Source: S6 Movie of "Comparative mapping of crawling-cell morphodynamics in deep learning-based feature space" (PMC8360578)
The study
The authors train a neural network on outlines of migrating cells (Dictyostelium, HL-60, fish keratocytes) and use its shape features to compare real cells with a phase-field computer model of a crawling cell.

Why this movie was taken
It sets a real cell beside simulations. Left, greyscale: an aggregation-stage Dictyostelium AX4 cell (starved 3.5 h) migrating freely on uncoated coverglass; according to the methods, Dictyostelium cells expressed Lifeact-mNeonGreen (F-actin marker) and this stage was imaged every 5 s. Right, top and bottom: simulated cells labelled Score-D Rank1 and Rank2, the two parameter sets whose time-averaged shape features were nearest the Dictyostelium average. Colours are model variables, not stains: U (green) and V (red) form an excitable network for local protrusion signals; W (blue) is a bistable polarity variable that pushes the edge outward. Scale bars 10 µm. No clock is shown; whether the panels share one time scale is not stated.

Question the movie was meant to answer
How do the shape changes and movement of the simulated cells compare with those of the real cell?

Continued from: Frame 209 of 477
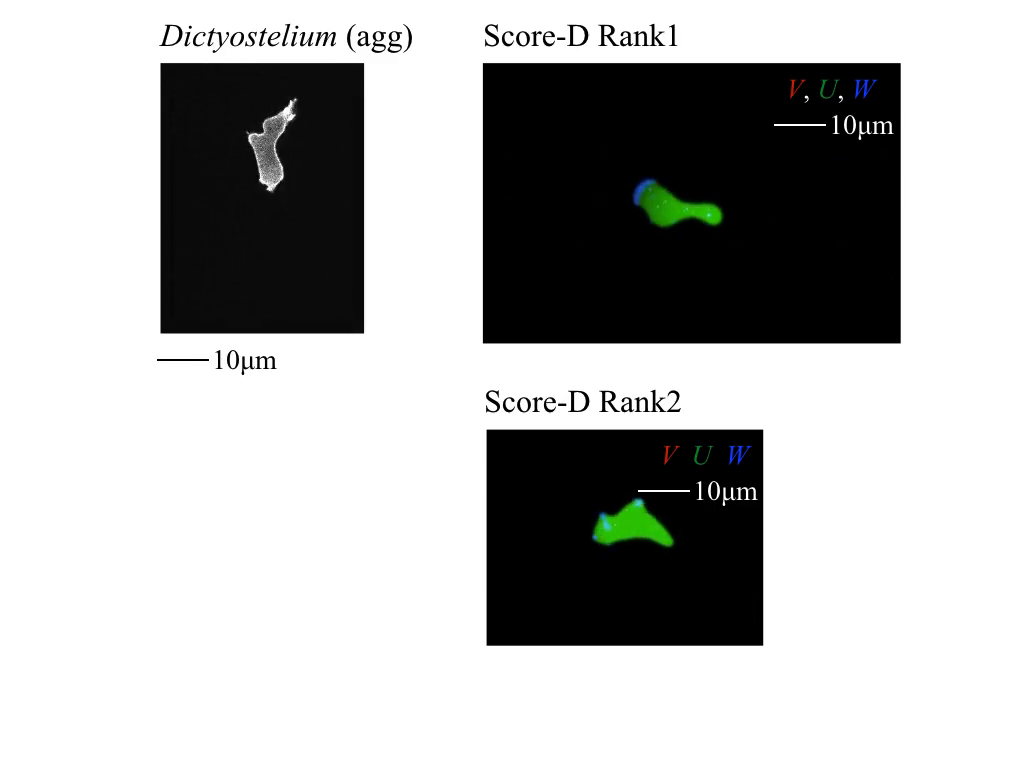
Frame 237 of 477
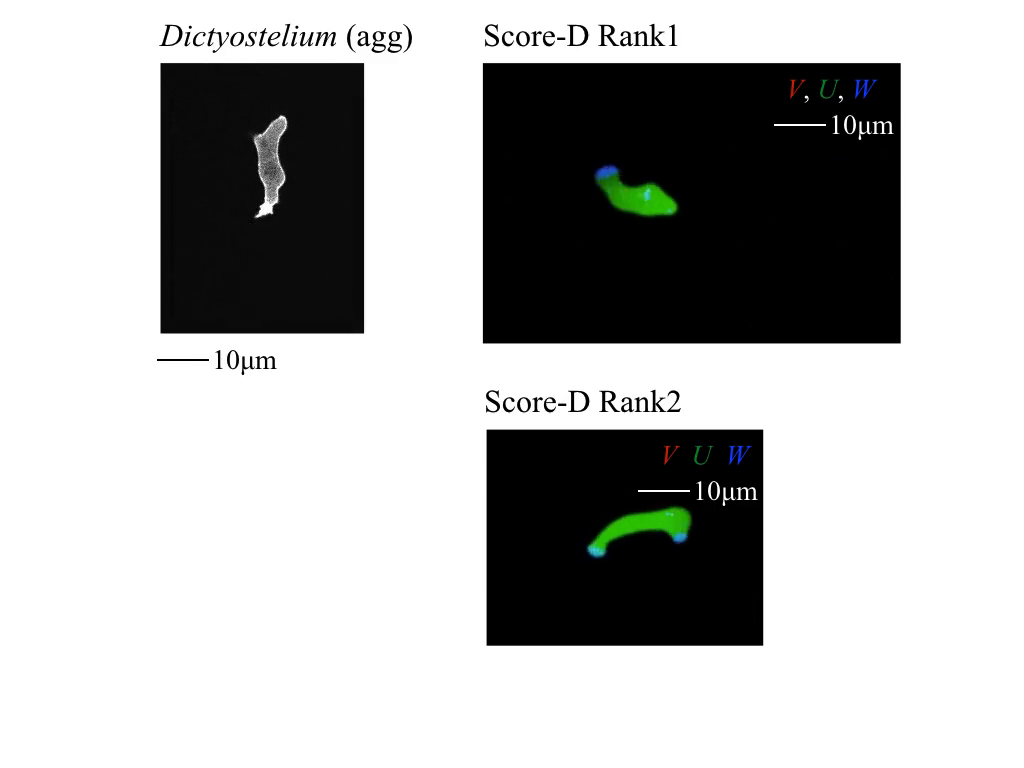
The Dictyostelium cell swaps ends once more, returning to the blunt lobe that had just lost. The ragged tip stops advancing almost at once and loses its long spikes, but keeps a Lifeact-bright cap. Only when F-actin begins to build at the opposite lobe does that cap dim to a rim, and the old tip draws back about 3 µm as the lobe becomes dense and extends about 6-7 µm as a narrow, ragged pseudopod. The stall thus comes well before the new front, as if growth had ended by itself, whereas actin loss and retraction coincide with the new growth and fit either competition or flow of cytoplasm into the new arm. Rivalry in upstream signals would be invisible here. Cortical contraction probably draws in the old front.

Rank1's W collects at one corner, where V fires repeatedly, but a single cap follows and turns to draw out an arm while the tail retracts about 8-9 µm. This weakens my link between V firing and front splitting. Rank2's W first scatters over several corners, then one cap wins and stretches the body. W later returns at the far tip as that cap shrinks to a side corner, leaving two fronts on an arched body.

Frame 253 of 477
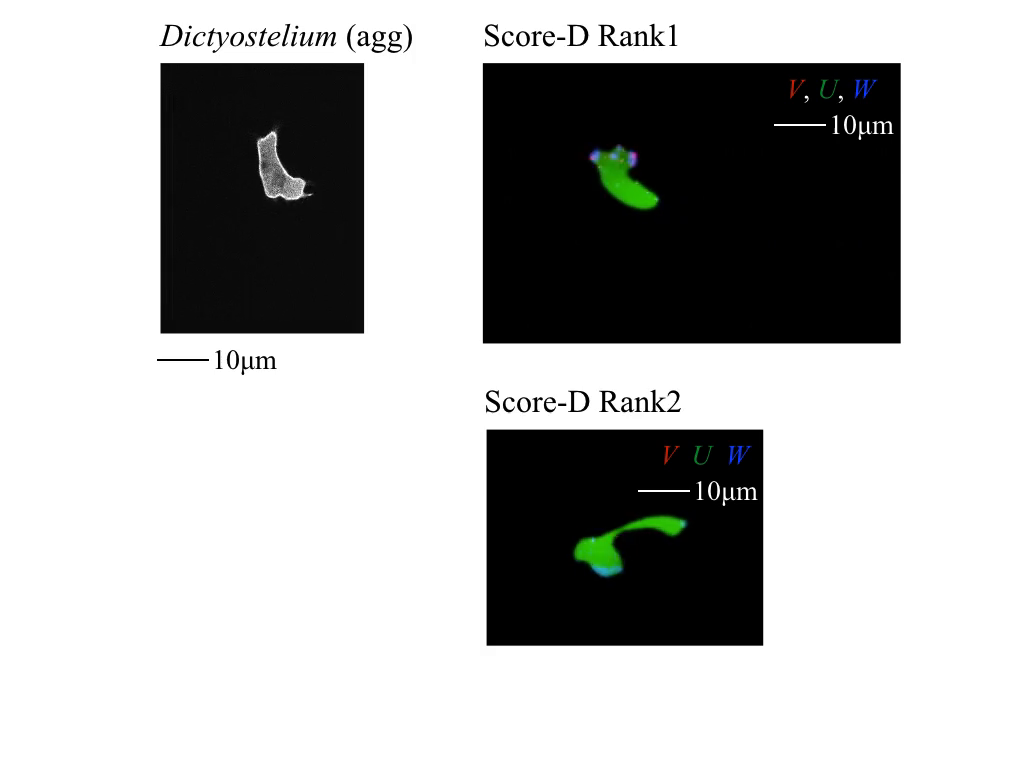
The Dictyostelium cell turns by replacing its newest front with a neighbouring one. The ragged pseudopod at the blunt lobe thins to a hook and withdraws about 4 µm. As it shrinks, a small bump on the adjacent flank swells abruptly into a Lifeact-dense knob, probably a new burst of branched actin assembly. The knob extends about 5 µm and sprouts spikes, then its F-actin falls back to a rim and one thin spike, leaving an L-shaped cell. The opposite end also draws in about 3 µm, so cortical contraction probably helps push cytoplasm into the new arm.

Rank1's W cap broadens and breaks into corner patches as the rear retracts. V becomes evident over the outer patches only once they are separating, so here it may accompany or reinforce splitting rather than start it.

Rank2's far-tip front wins: W fades from the side corner, and that arm thins towards a tail. The winning cap then splits, and one daughter patch outlasts the other and turns the front sideways.

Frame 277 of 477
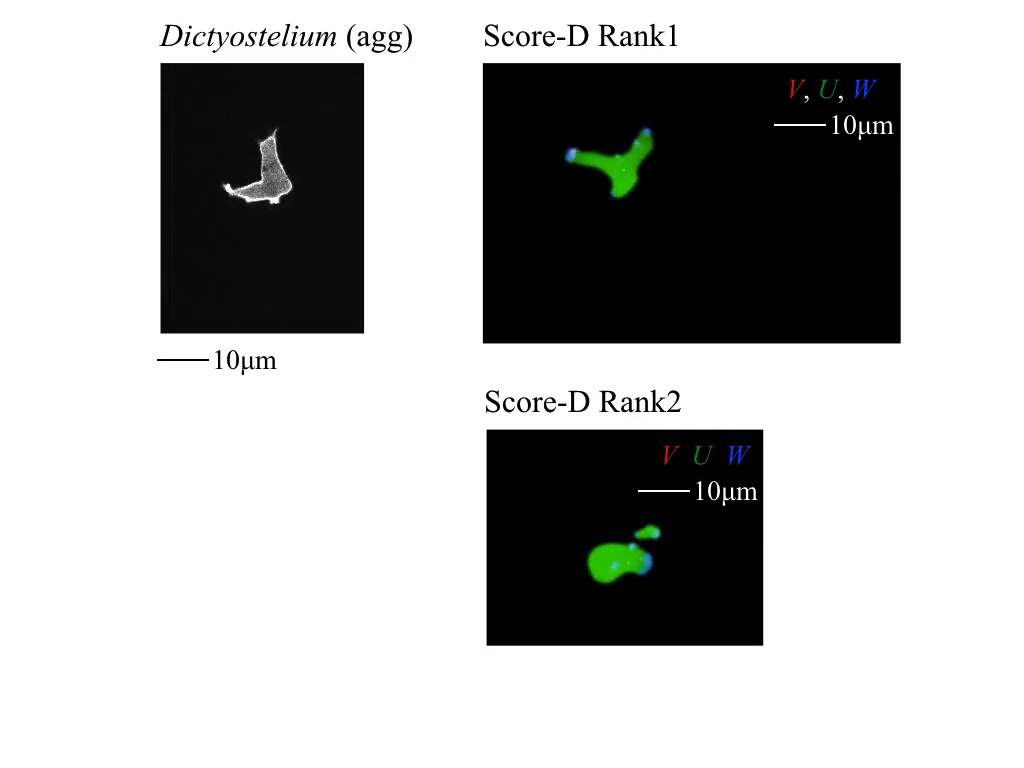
The Dictyostelium cell replaces its front again, at the other corner of the same broad end. The recent flank arm loses its spike and draws back about 3 µm into a rounded corner. Small Lifeact-rich projections then appear across the base and persist at the opposite corner, which lengthens, slowly then faster, into a pointed arm about 8 µm long with an F-actin-dense, hooked tip. Local branched assembly probably drives it while cortical contraction rounds the old front.

Rank1's W patches merge into two, each pulling out an arm while the rear retracts. W favours one arm, appears briefly at the rear, then fragments in the favoured arm as faint V returns at its sibling, so neither has won.

Rank2 does something the real cell does not: its thin tail breaks, detaching a fragment that keeps small W patches but shrinks. This probably reflects a phase-field neck too thin to survive, with overall area control letting the main body grow at its expense. W in that body shifts to the side facing the fragment.

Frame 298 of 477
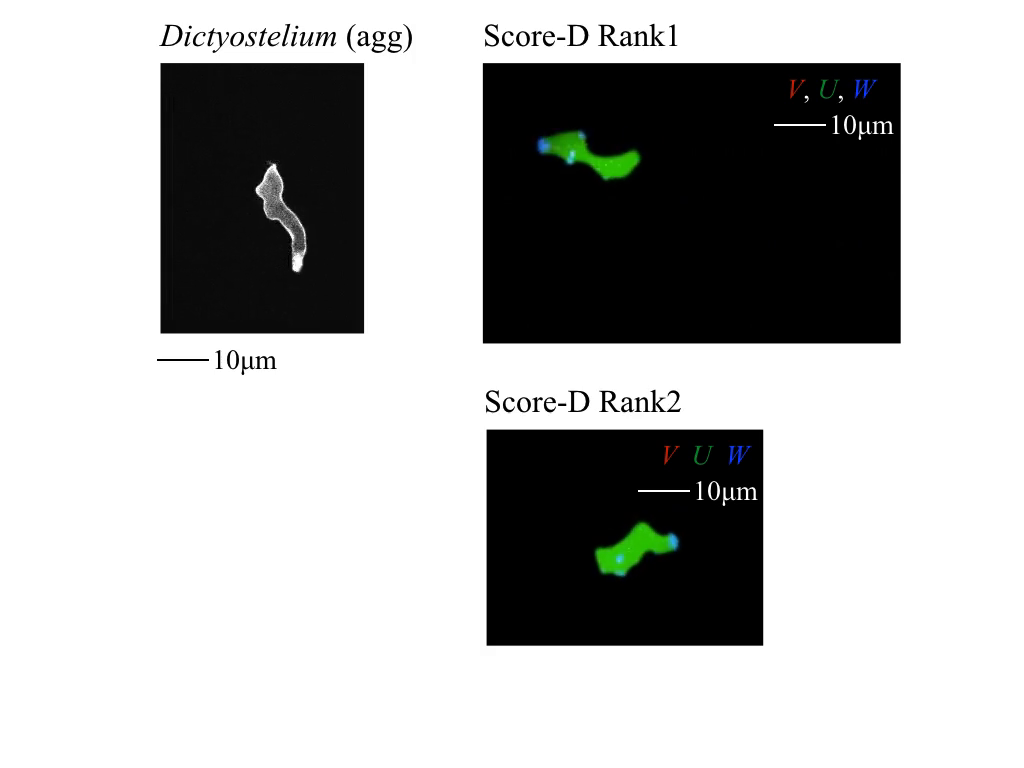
The Dictyostelium cell commits to one strong front, leaving last interval's pointed arm short-lived. A small Lifeact-rich bump on its base swells and briefly forks; one branch becomes a dense F-actin knob and the other is absorbed. The winner then carries its actin cap forward as a curved pseudopod about 13 µm beyond the old base, one of the largest advances so far. The shaft behind keeps only a cortical rim, so assembly is probably confined to the moving tip. The hooked arm shrinks to a corner and the opposite end draws in by about 6 µm, consistent with contraction moving cytoplasm into the new front.

Rank1's V-bearing arm wins: W fades from its sibling, and the winning cap broadens with V before breaking up over a U-poor zone. This order again favours V firing before splitting, while the losing arms merge into a tail.

Rank2's fragment was not lost, as its shrinkage had suggested: a W-driven bump reaches it and they fuse. Its tip then becomes a W-capped front, while a second patch appears on the opposite flank.

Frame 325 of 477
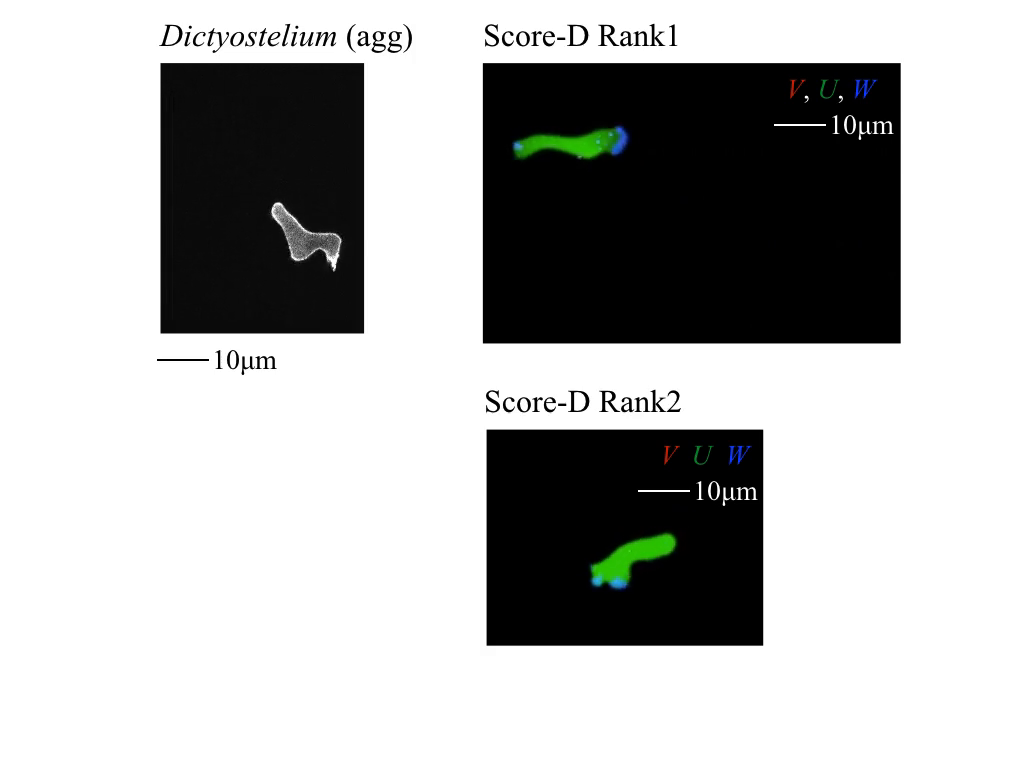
The Dictyostelium cell replaces its strong front with one on the flank, so the commitment I described was short-lived. The curved pseudopod gains about 3 µm while its dense Lifeact cap thins to a cortical rim, so local assembly has probably expired. Only then does a ruffled, F-actin-rich projection appear on its convex side. It lengthens to about 5 µm, widens as cytoplasm enters, then bends toward the old front by sprouting spikes along one side. The old front draws back about 5 µm into a corner, and the rear moves forward about 6-7 µm, consistent with cortical contraction. Front loss before replacement again suggests expiry rather than direct competition.

Rank1 reverses polarity: its leading W cap advances about 5 µm and then shrinks, while a V-tinged patch near the rear grows into a broad crescent over a U-poor zone and the old tail is absorbed. Here V accompanies front selection without splitting.

Rank2 also reverses. W leaves the rejoined tip, appears briefly along the flank, then settles as paired patches at the opposite end.

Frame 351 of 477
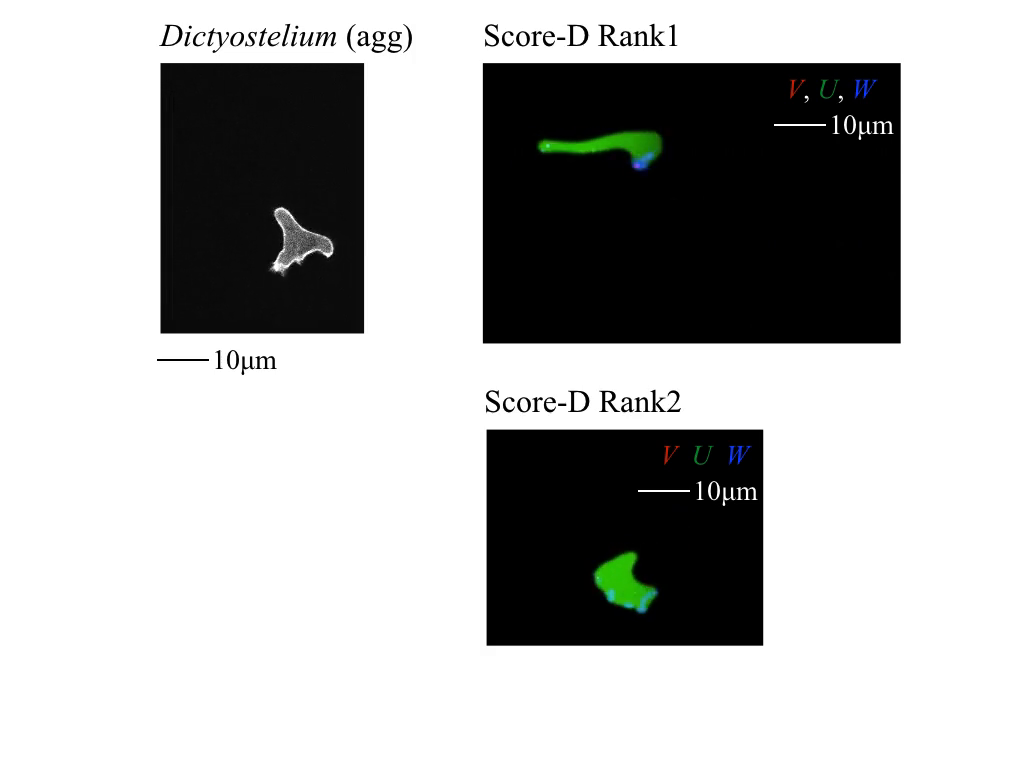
The Dictyostelium cell replaces its flank pseudopod with a front on the opposite side of the body. The pseudopod first gains about 1 µm, then stalls as Lifeact falls to a rim and small tip spikes. F-actin next appears as a low ruffle along the far flank, which quickly swells into a dense, ragged projection about 5 µm long, probably through a new burst of branched assembly. The old arm shortens by 4-5 µm mainly as this one grows. So stalling precedes replacement, but retraction may still involve competition or cytoplasm drawn into the new arm. Lifeact is already thinning there, leaving a Y-shaped cell.

Rank1 behaves more persistently: its W cap advances about 6 µm while small W bumps near the rear are absorbed. W then shifts to a neighbouring corner, tinged with V, and turns the front without a clear split.

Rank2 selects one of its paired W patches as the old arm retracts about 8 µm. The winning cap then fragments along the edge, reopening the choice.

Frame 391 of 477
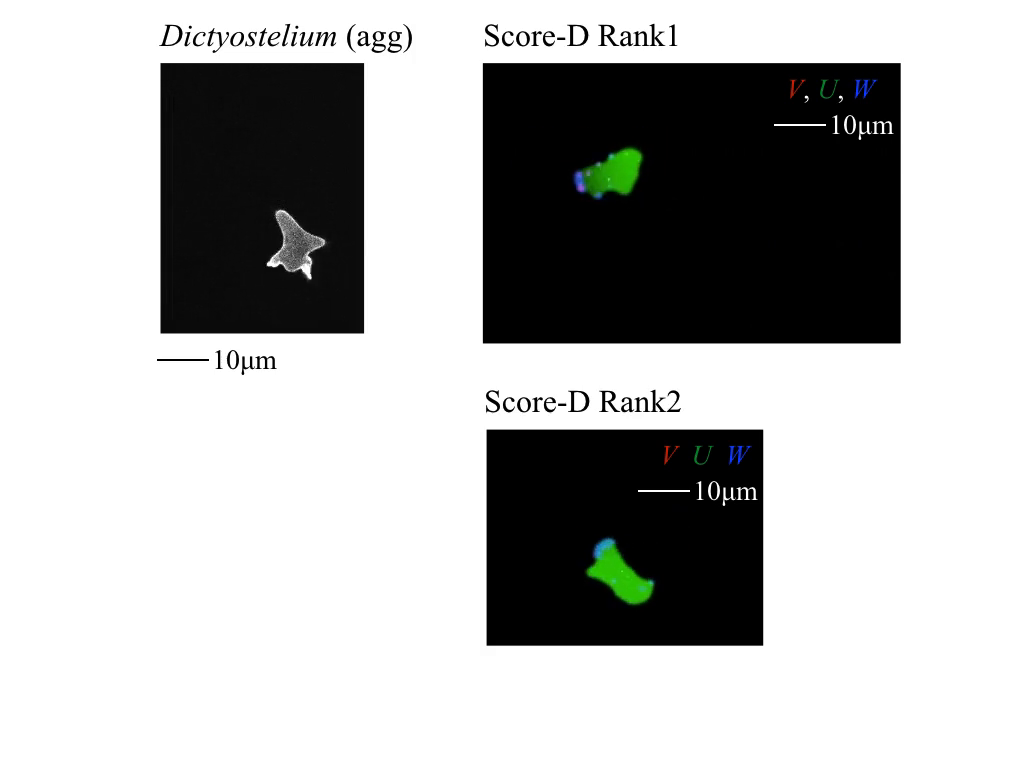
The Dictyostelium cell fires again at an arm whose Lifeact had mostly fallen to a rim, so a smooth tip is not a lasting rear. That arm throws out a ragged, F-actin-rich projection about 5 µm long almost at right angles, while the ragged projection elsewhere shrinks to a corner. Cytoplasm follows into the new one and bends the whole arm, yet it thins to a hook at its tip and withdraws, perhaps because it failed to adhere. Small spikes then appear at several ends before a Lifeact-tipped pseudopod extends about 5 µm from the base. It shortens and broadens, and its base ends up with two dense projections. Branched assembly has probably restarted at both, leaving selection unresolved.

Rank1 absorbs its long tail, then turns as a flank W patch outlasts the leading cap, whose arm shrinks away. V first tints the leading cap, then lights a small spot on the flank just before the winning W patch grows there, so V may have seeded this selection; it returns once that patch has won.

Rank2 reverses: W leaves its fragmented front, reappears as two knobs at the opposite end, and one becomes the dominant cap.

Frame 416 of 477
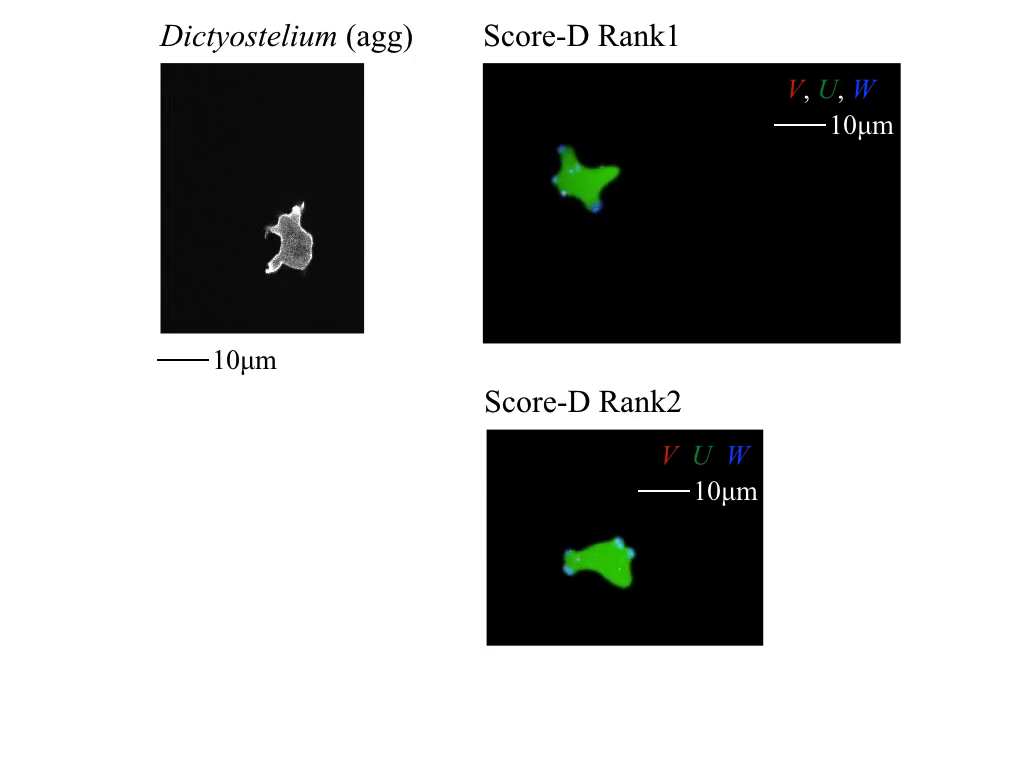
The Dictyostelium cell first favours one of its two base projections, then switches again. That pseudopod lengthens by about 3 µm while its sibling loses Lifeact, then thickens as cytoplasm enters, dims to a rim and draws back about 4 µm into a rounded side. Fine spikes flicker on the neighbouring flank as it shortens, without becoming a front. F-actin then rebuilds at the losing sibling and at the opposite end, which sprouts a dense knob about 2-3 µm beyond its old tip. Losing Lifeact therefore did not eliminate the sibling; probably branched assembly refires there once its local excitability recovers. The opposite flank rounds and draws in, consistent with cortical contraction, but no front dominates.

Rank1's V fades first, then its W cap broadens and breaks into three patches. The two side patches draw out opposing arms while the middle one weakens, again placing V before splitting. Rank2's cap also divides, without evident V; its daughters separate to opposite corners and each splits again, so both models, like the cell, hold several competing fronts.

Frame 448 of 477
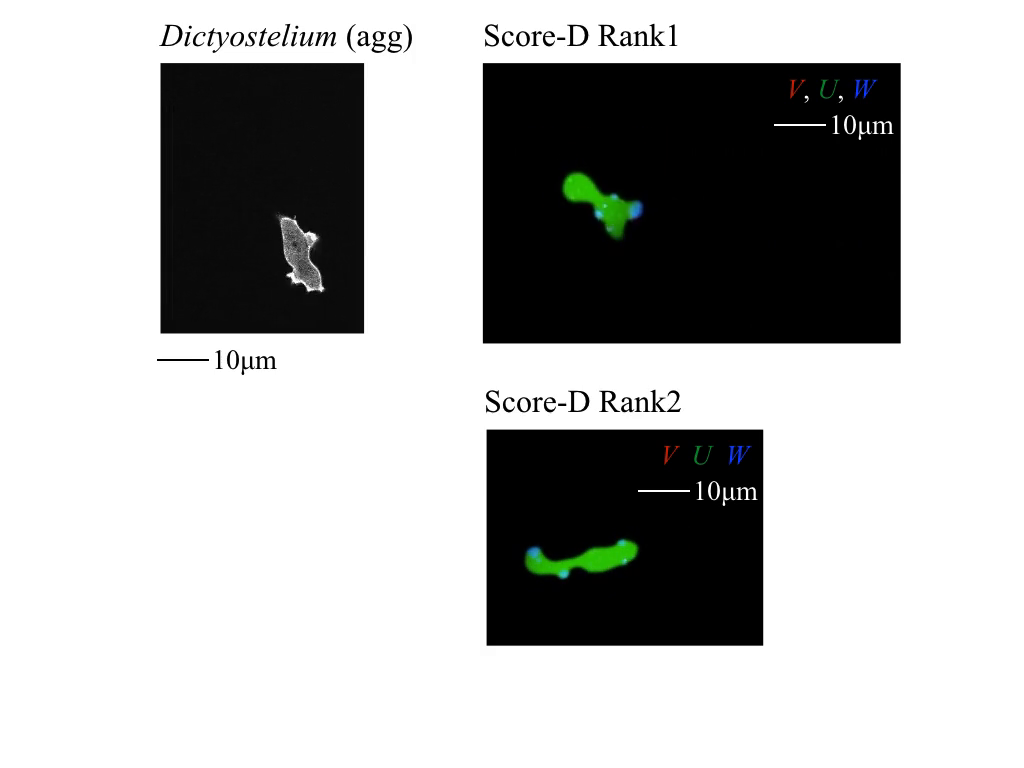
The Dictyostelium cell settles the contest with a front that was in neither rival: a corner of the flank that had just rounded and drawn in. A spiky, Lifeact-rich projection erupts there while the opposite end is still throwing out spikes, so the fronts overlap. It then surges, for a net advance of about 5 µm, as the dense base projection is absorbed and the far end becomes smooth and retracts. This order is compatible with competition, and contraction probably pushes cytoplasm into the new end. The new tip soon dims to a rim, then small F-actin projections reappear at its corners and a ragged one on the flank, reopening selection.

Rank1's W persists in one opposing arm, which advances about 8 µm while the others are absorbed. A faint V tint appears in that cap before it splits, and W then leaves one corner for the sideways sibling.

Rank2's split patches coalesce at each end, so that splitting was temporary. The stronger cap extends about 7-8 µm, thinning the body, then turns as a flank W patch raises a bump. The weaker end keeps some W, so polarity remains unresolved; near the end of the interval its picture stops changing altogether, probably because its playback has ended.

